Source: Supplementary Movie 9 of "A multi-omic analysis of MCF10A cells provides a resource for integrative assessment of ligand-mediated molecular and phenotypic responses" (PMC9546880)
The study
The authors treat MCF10A cells, a non-transformed human mammary epithelial line, with a panel of ligands (EGF, HGF, OSM, IFNG, TGFB, BMP2) and measure molecular and cellular responses over 48 h.

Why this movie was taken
It is part of a follow-up test of JAK/STAT signalling in the response to oncostatin M (OSM), an IL6-family cytokine. Cells on collagen-coated plates, in medium without added EGF or insulin, received 10 ng/ml OSM together with 10 µM ruxolitinib, a JAK/STAT inhibitor, at 0 h. Supplementary Movie 8 is the companion with OSM alone. Single panel, greyscale, phase-contrast appearance, no fluorescence shown. A red nuclear dye was used in this experiment to count cells, but it is not visible here. IncuCyte, 10X objective, one image every 30 min for 48 h (97 frames); the clock is printed at lower right. No scale bar.

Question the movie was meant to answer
How do the number, arrangement and movement of the cells change, if at all, over 48 h when OSM is given with a JAK/STAT inhibitor?

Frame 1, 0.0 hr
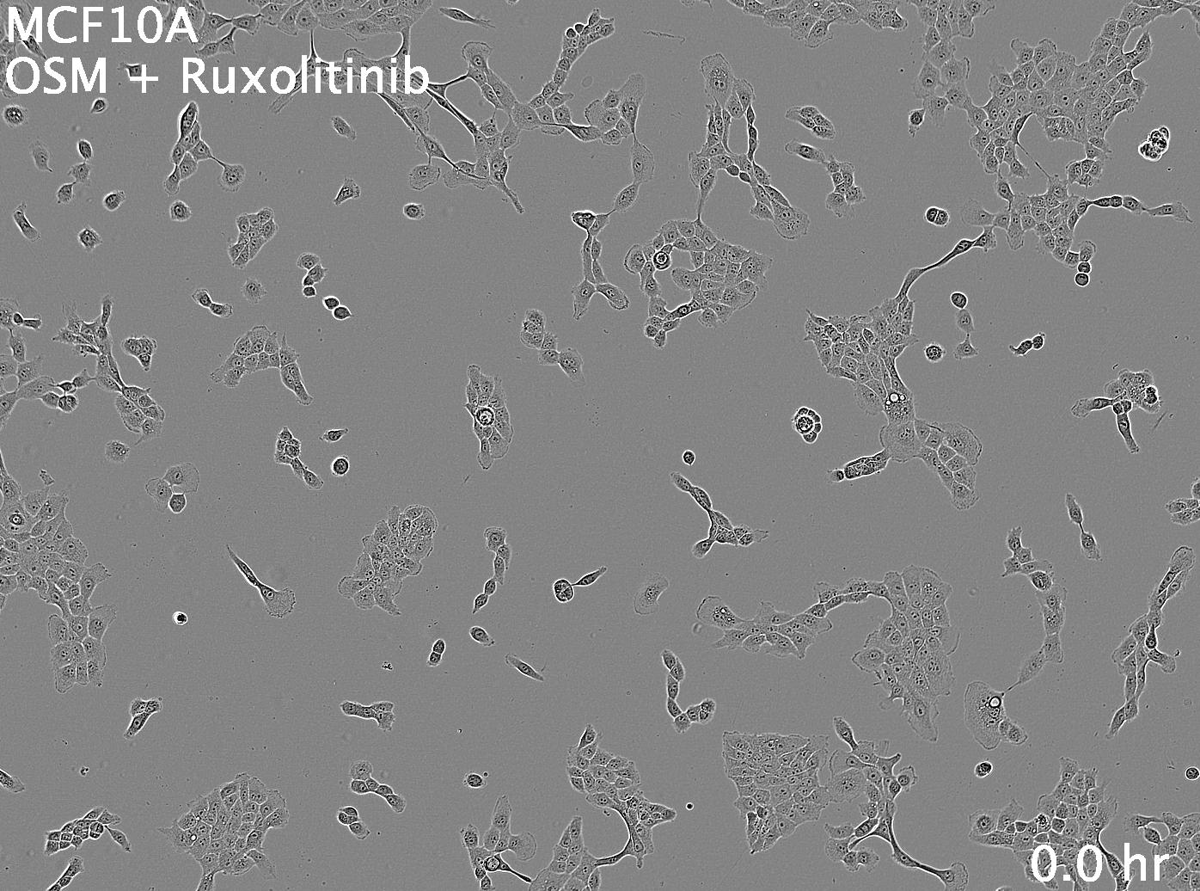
MCF10A cells are mammary epithelial cells that crawl on collagen through integrin adhesions and lamellipodia, and hold their neighbours through cadherin junctions; the balance between these grips sets whether they spread, scatter or gather. Proliferation normally depends heavily on EGF and insulin, both left out of this medium, so any growth must rely on OSM, residual factors or ligands the cells make themselves. In other work, OSM binds OSMR–gp130, whose associated JAKs phosphorylate STAT3 and also feed ERK and PI3K signalling. Ruxolitinib blocks JAK1/2 kinase activity, so the test is whether OSM can still change the cells' number, arrangement and movement without that step.

At the start the cells are attached but far from confluent. Many sit in flat, single-layered islands with close cell–cell borders and thin, spread margins, while others form short chains, pairs or singles. Elongated cells bridge some islands, as in the narrow cord joining two colonies in the close-up, suggesting junctions that hold under tension. A few bright, rounded doublets could be dividing or poorly spread cells, and the bright clumps may be loosely attached or dying; one frame cannot decide. This is the baseline, too early to show a drug or cytokine effect.

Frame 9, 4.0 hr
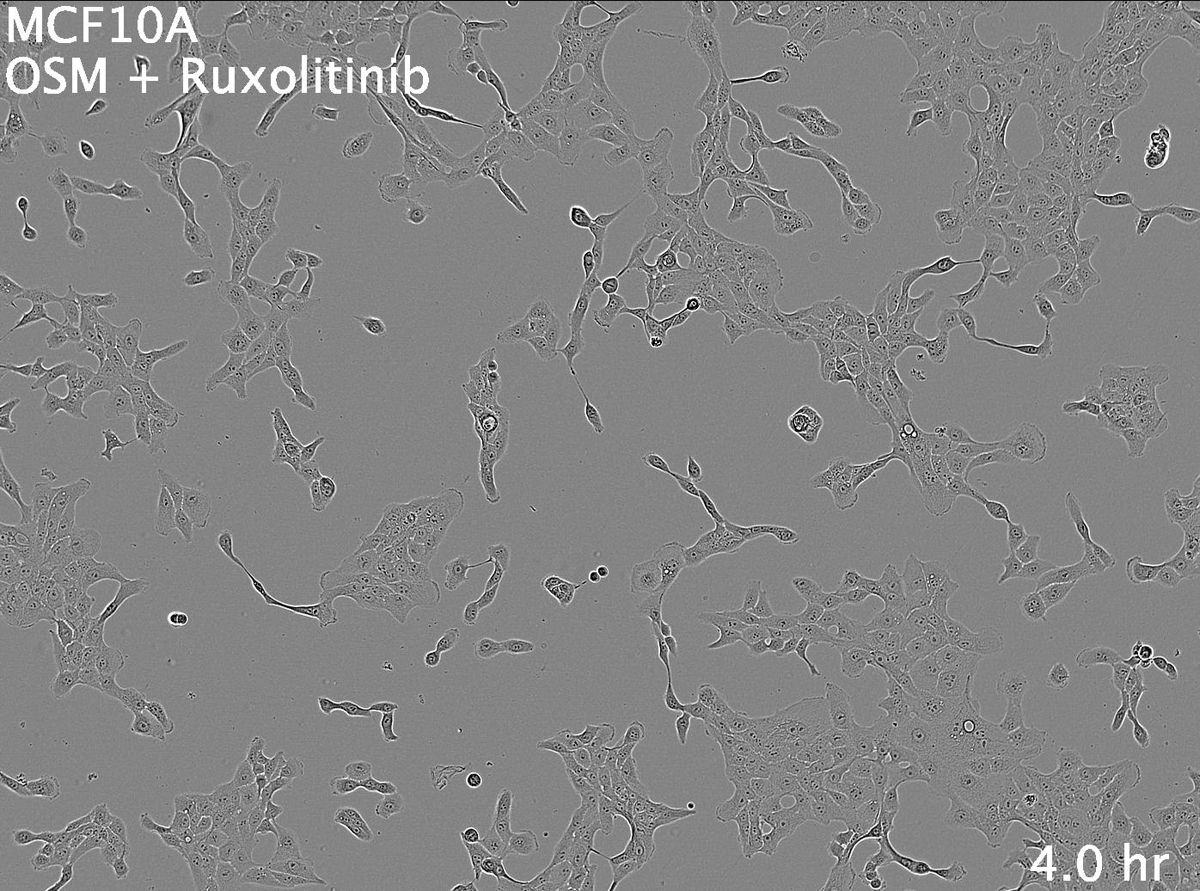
The MCF10A cells spread and crawl into one another, turning separate islands into a loose, connected network while JAK1/2 should be inhibited. Many initially rounded singles have flattened or joined neighbours. In the close-up, the central colony meets the colony beside it by about 2 h, then extends a chain of cells to a small cluster below; elsewhere, neighbouring islands merge into one broad sheet. Broad, thin margins suggest actin-driven lamellipodia pulling on collagen, while the stretched cords that persist and bend support the earlier idea of junctions holding under load.

This early motility therefore does not obviously need JAK activity, though drug potency is not measured here. It may run on integrin signalling, self-made EGFR ligands or continued post-plating spreading; OSM's contribution cannot be separated without an untreated control. A few bright doublets appear, consistent with division, but the larger covered area mostly reflects spreading and cannot be read as proliferation.

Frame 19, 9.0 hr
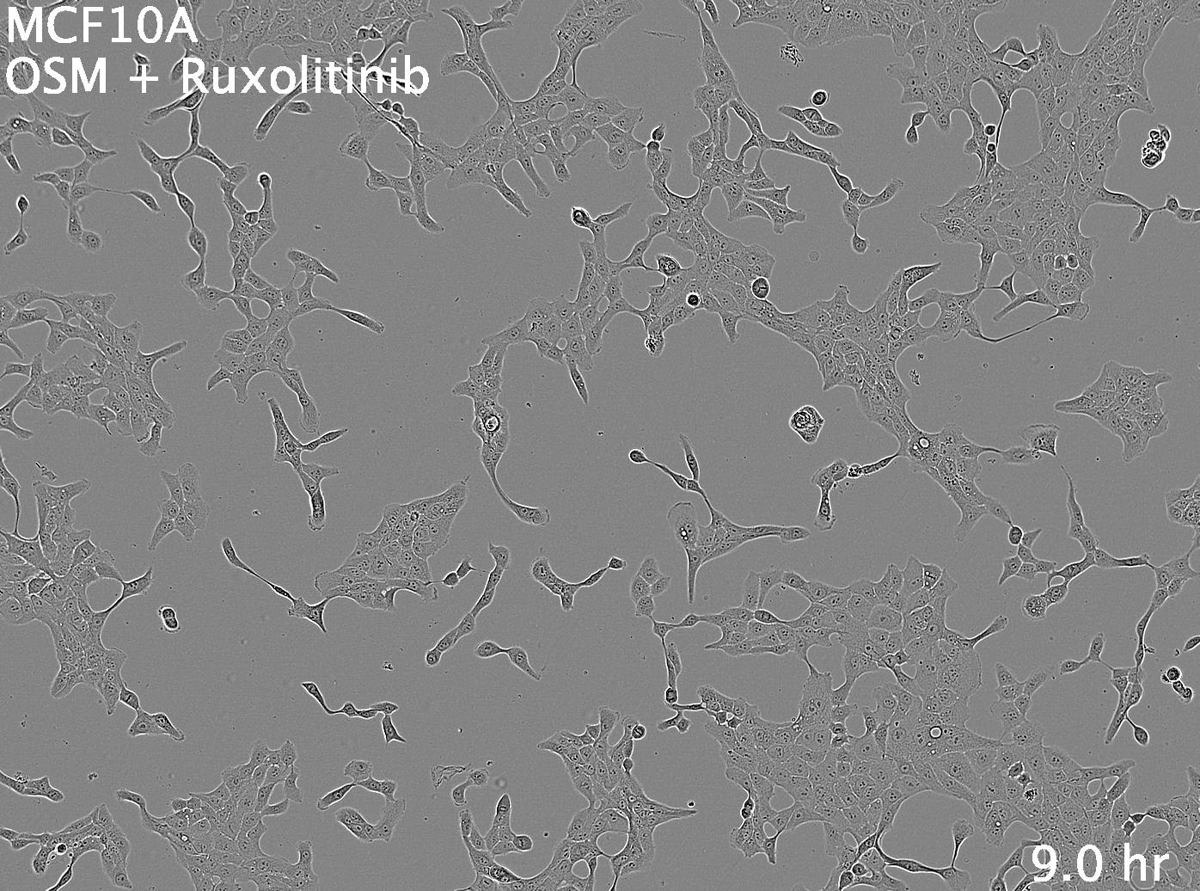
The MCF10A cells are now remodelling the network as well as extending it, making and losing contacts within hours. Cells between the upper central colony and the chain beside it close the gap into a continuous arc, while the branched chain below loses its cord to the large lower sheet. In the close-up, a fan-fronted leader advances from the central colony, meets an elongated cell from the neighbouring chain around 8 h, then withdraws by 9 h. The colony's opposite arm narrows into a thin file. This suggests that lamellipodial traction and actomyosin contraction pull on junctions that sometimes hold and sometimes fail, so the earlier "persistent" cords are only partly durable.

Larger islands stay cohesive, with neither wholesale scattering nor compaction, so active migration continues despite the inhibitor. Several cells round up transiently; one in the chain rounds near 5 h and soon respreads, probably by dividing. Some proliferation is therefore plausible, but net growth remains unmeasured.

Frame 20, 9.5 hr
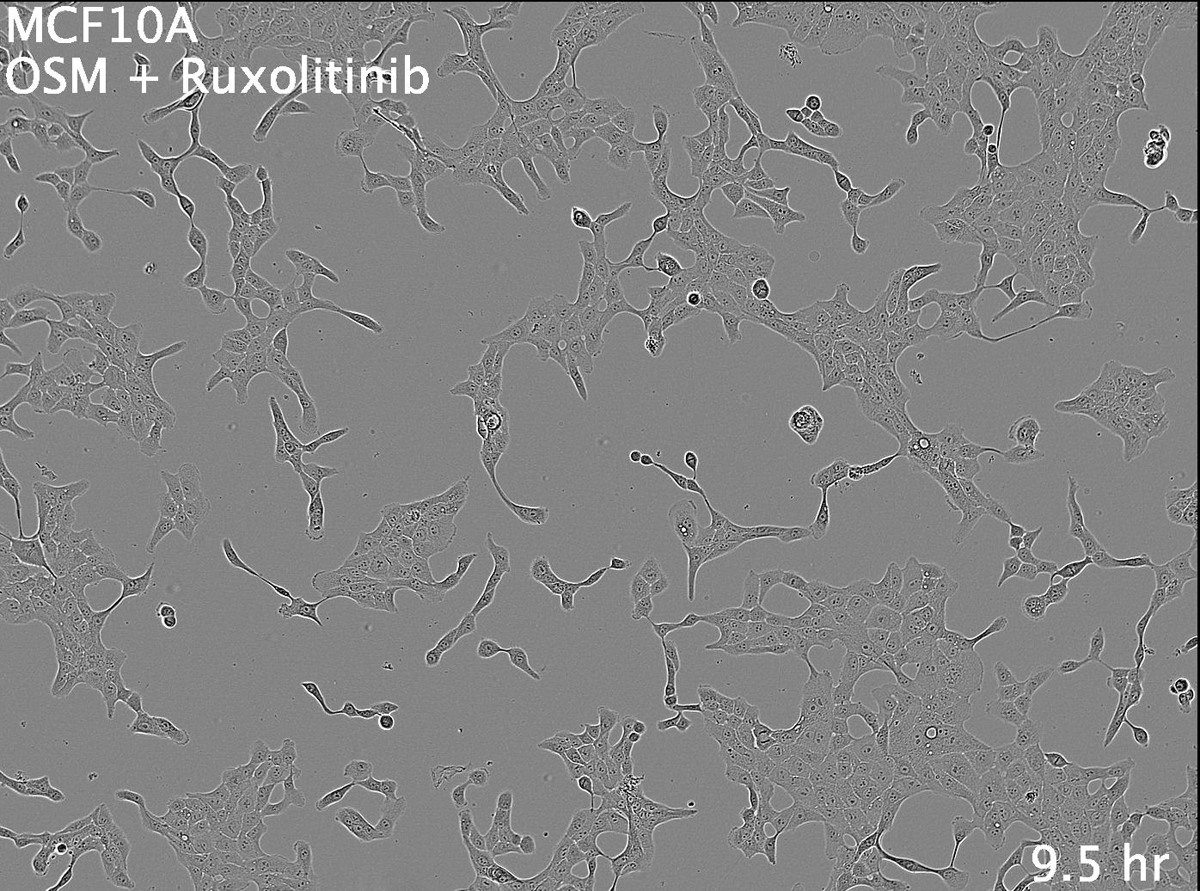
The MCF10A cells are dividing while they keep rewiring the network, so neither activity is abolished with ruxolitinib present. The rounded cell linking the upper colony to the small cluster below is replaced by two smaller cells in the same place, and the bridge holds: probably a mitosis completed without breaking neighbour junctions. At the top of the large sheet, a cell with a dark central band, resembling a metaphase plate, also appears to become a smaller pair. This strengthens the earlier case for proliferation, though the rate and OSM's part in it remain unknown.

The chain hanging from the upper colony elongates its end cell and touches the arm of the central branched colony, making a new link within 30 min. Meanwhile a fan-shaped cell beside the upper colony loses its broad front and rounds against its neighbour. Several chain-end cells also round up; mitotic entry, contractile retraction and stress are all possible.

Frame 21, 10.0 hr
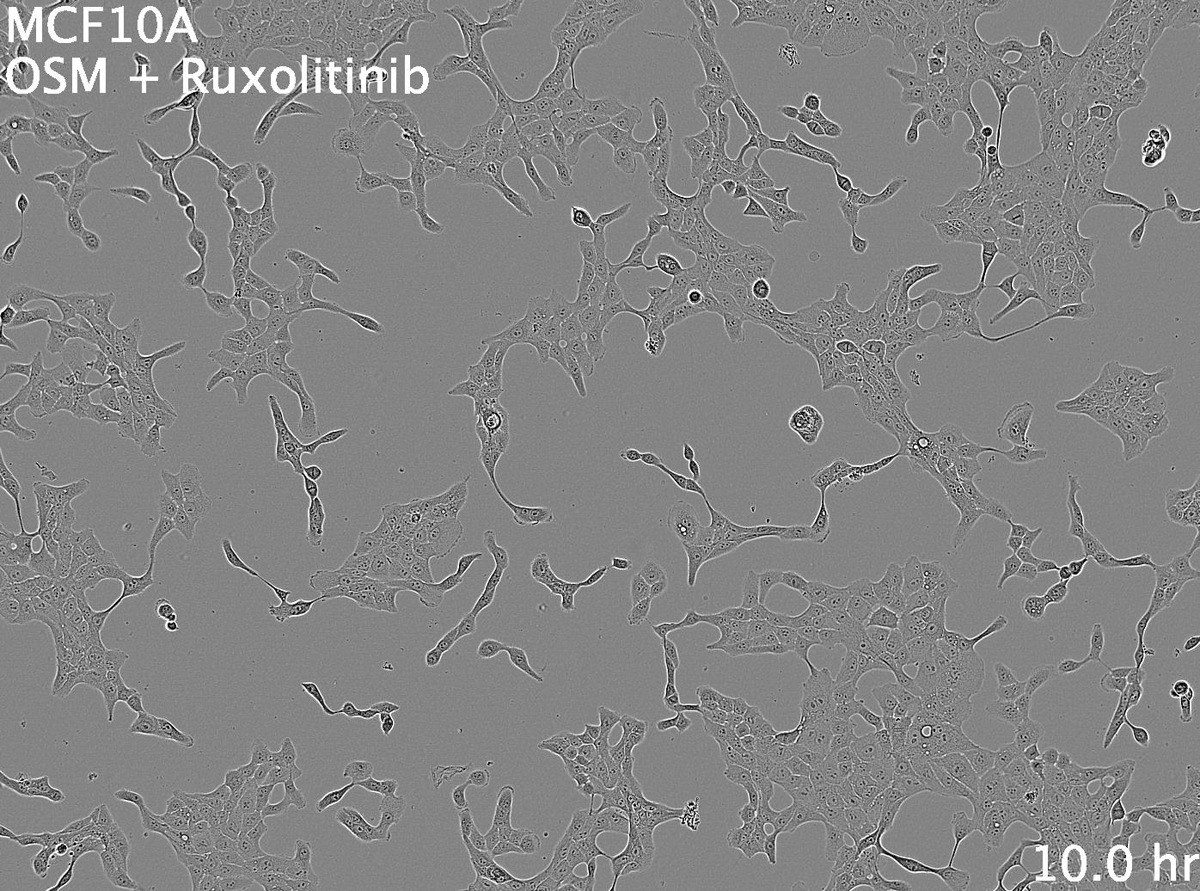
Several MCF10A cells pass through mitosis in this half hour, strengthening the case that the cell cycle runs with ruxolitinib present and no added EGF or insulin. The dense, elongated cell bridging the small cluster and the branched chain becomes two compact daughters in line with the chain. The bridge survives, so neighbour junctions probably held through cytokinesis. At the lower edge of the large sheet, another dense cell likewise becomes a pair. In the neck of the upper colony, two flat cells contract into sharply outlined shapes, one with a dark midline band resembling a metaphase plate.

The fan-shaped cell that rounded at 9.5 hr has respread as one elongated cell, and a rounded chain-end cell has also lengthened, favouring transient contraction over division in these two. At the left, a small island joins the neighbouring sheet. Near the bottom, a granular clump that lay against the bottom central colony at 9.5 hr now sits on the tip of its side arm. It moves too far in one step to be a spreading cell, so it is probably loose dead-cell debris that the colony has caught. Some cells have therefore died, but not necessarily here, and divisions do not yet establish net growth.

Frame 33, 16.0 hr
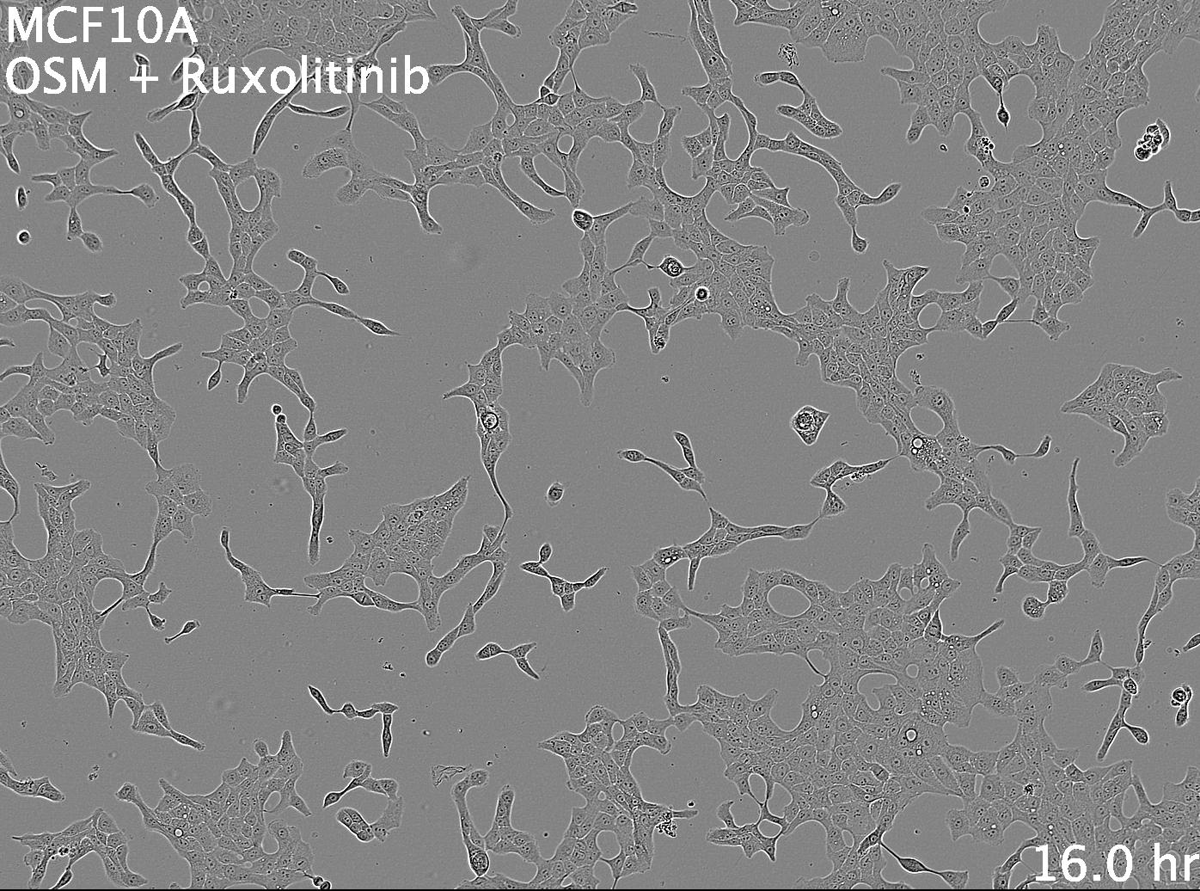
The MCF10A cells keep dividing and merging over these six hours, knitting neighbouring colonies into broader sheets. A dense, rounded cell in the upper colony becomes a pair by 11 h, and the two sharply outlined neck cells give way to smaller cells, supporting the earlier reading of mitosis. Along the cord to the upper-right sheet, the end cell rounds into a doublet at 13 h; more rounded cells appear at 15 h and flatten by 16 h while a thin link remains, suggesting junctions or membrane tethers survive rounding.

The fan-shaped cell beside the colony elongates, then arches back to it, enclosing a gap. The cell next to it rounds at 10.5–11 h with a dark midline band, like a metaphase plate, and becomes two daughters by 11.5 h. These stay attached, and by 15 h their contact has been drawn out into a fine thread. The lower-middle colony joins the large sheet, and the long central arm reaches the island below, although one cell separates from it and rounds.

Granular fragments between cells at the upper-right sheet's edge suggest some death, but frequent division and expanding sheets make modest net growth likely. The isolated right-hand island stays cohesive, neither scattering nor compacting, so nothing yet suggests OSM-driven gathering with JAK inhibited.

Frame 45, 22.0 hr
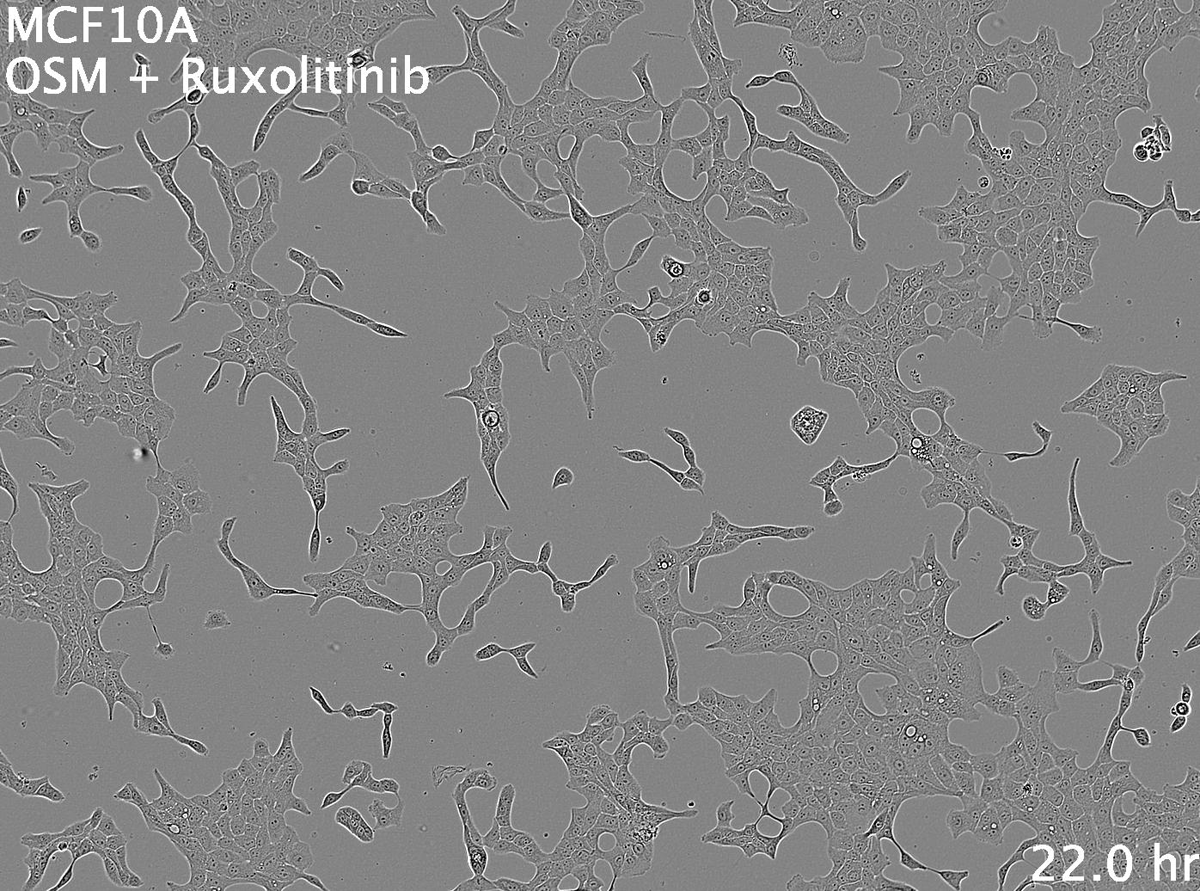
The MCF10A network slows while it still exchanges a few contacts, with new junctions forming about as readily as stretched ones fail. Outlines change less from one half hour to the next, and by about 19–20 h most of the early movement has gone; the covered area grows by only a few per cent. The long central arm loses its hold on the island below between 17 and 18 h, then shortens slightly to a tapered free tip, as expected if traction outpulled a narrow adhesion. That island instead gains the small branched cluster beside it by about 20 h. The central chain breaks into pieces, one of which joins the neighbouring sheet.

The single cell that had rounded after leaving the arm elongates and respreads, so its rounding was probably temporary retraction. Bright doublets that appear or flatten at several sites suggest that division continues, though such roundings are now clearly rarer than before 12 h.

Open spaces persist, and the right-hand island keeps its area almost unchanged. That is consistent with JAK-dependent gathering being blocked, though only the OSM-alone companion can show that.

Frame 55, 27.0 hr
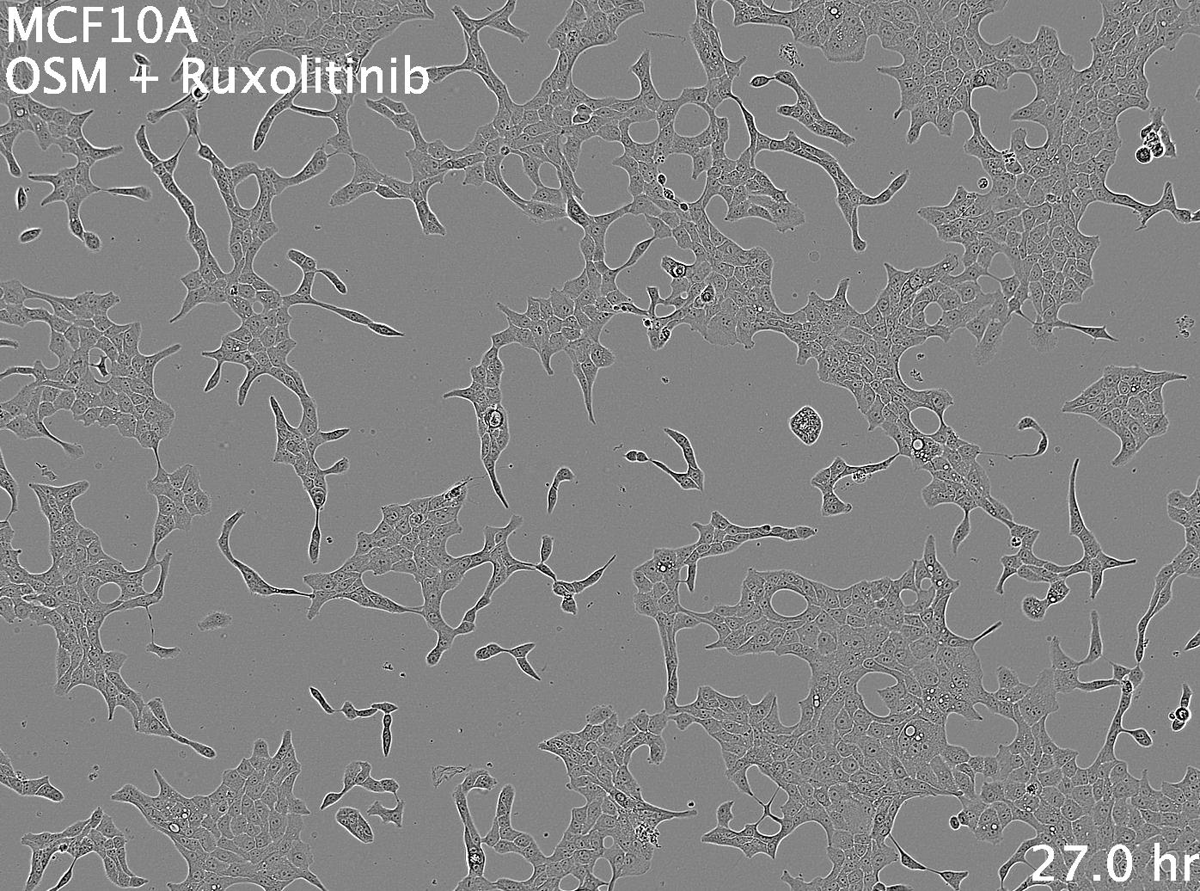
The MCF10A network stays in the slow state it had nearly reached by about 20 h, while individual cells still divide and die. The central arm keeps its tapered tip, and most colony outlines and open spaces barely shift, so traction and junctional resistance seem closer to balance than in the earlier rewiring. Limited growth-factor drive or JAK inhibition could contribute, but this movie cannot separate them.

The lone cell that respread earlier compacts around a dark midline band at 22.5 h, becomes a doublet at 23 h and then elongates into two linked cells by 23.5 h, so it divided without neighbours. In the small V-shaped group, an end cell rounds in the same way at 26.5 h and is a doublet at 27 h. In the upper colony a cell rounds at 26 h and has flattened by 27 h, also suggesting mitosis. Similar roundings, most of them mitotic in form, appear at over a dozen sites in these five hours.

In the same colony, cells lining a gap and the narrow bridge to its lower edge leave beaded fragments at 23.5 h, and dense bodies persist there. This resembles apoptosis, though the cause is unknown. Death now offsets part of the division, but the divisions visible here still look more numerous.

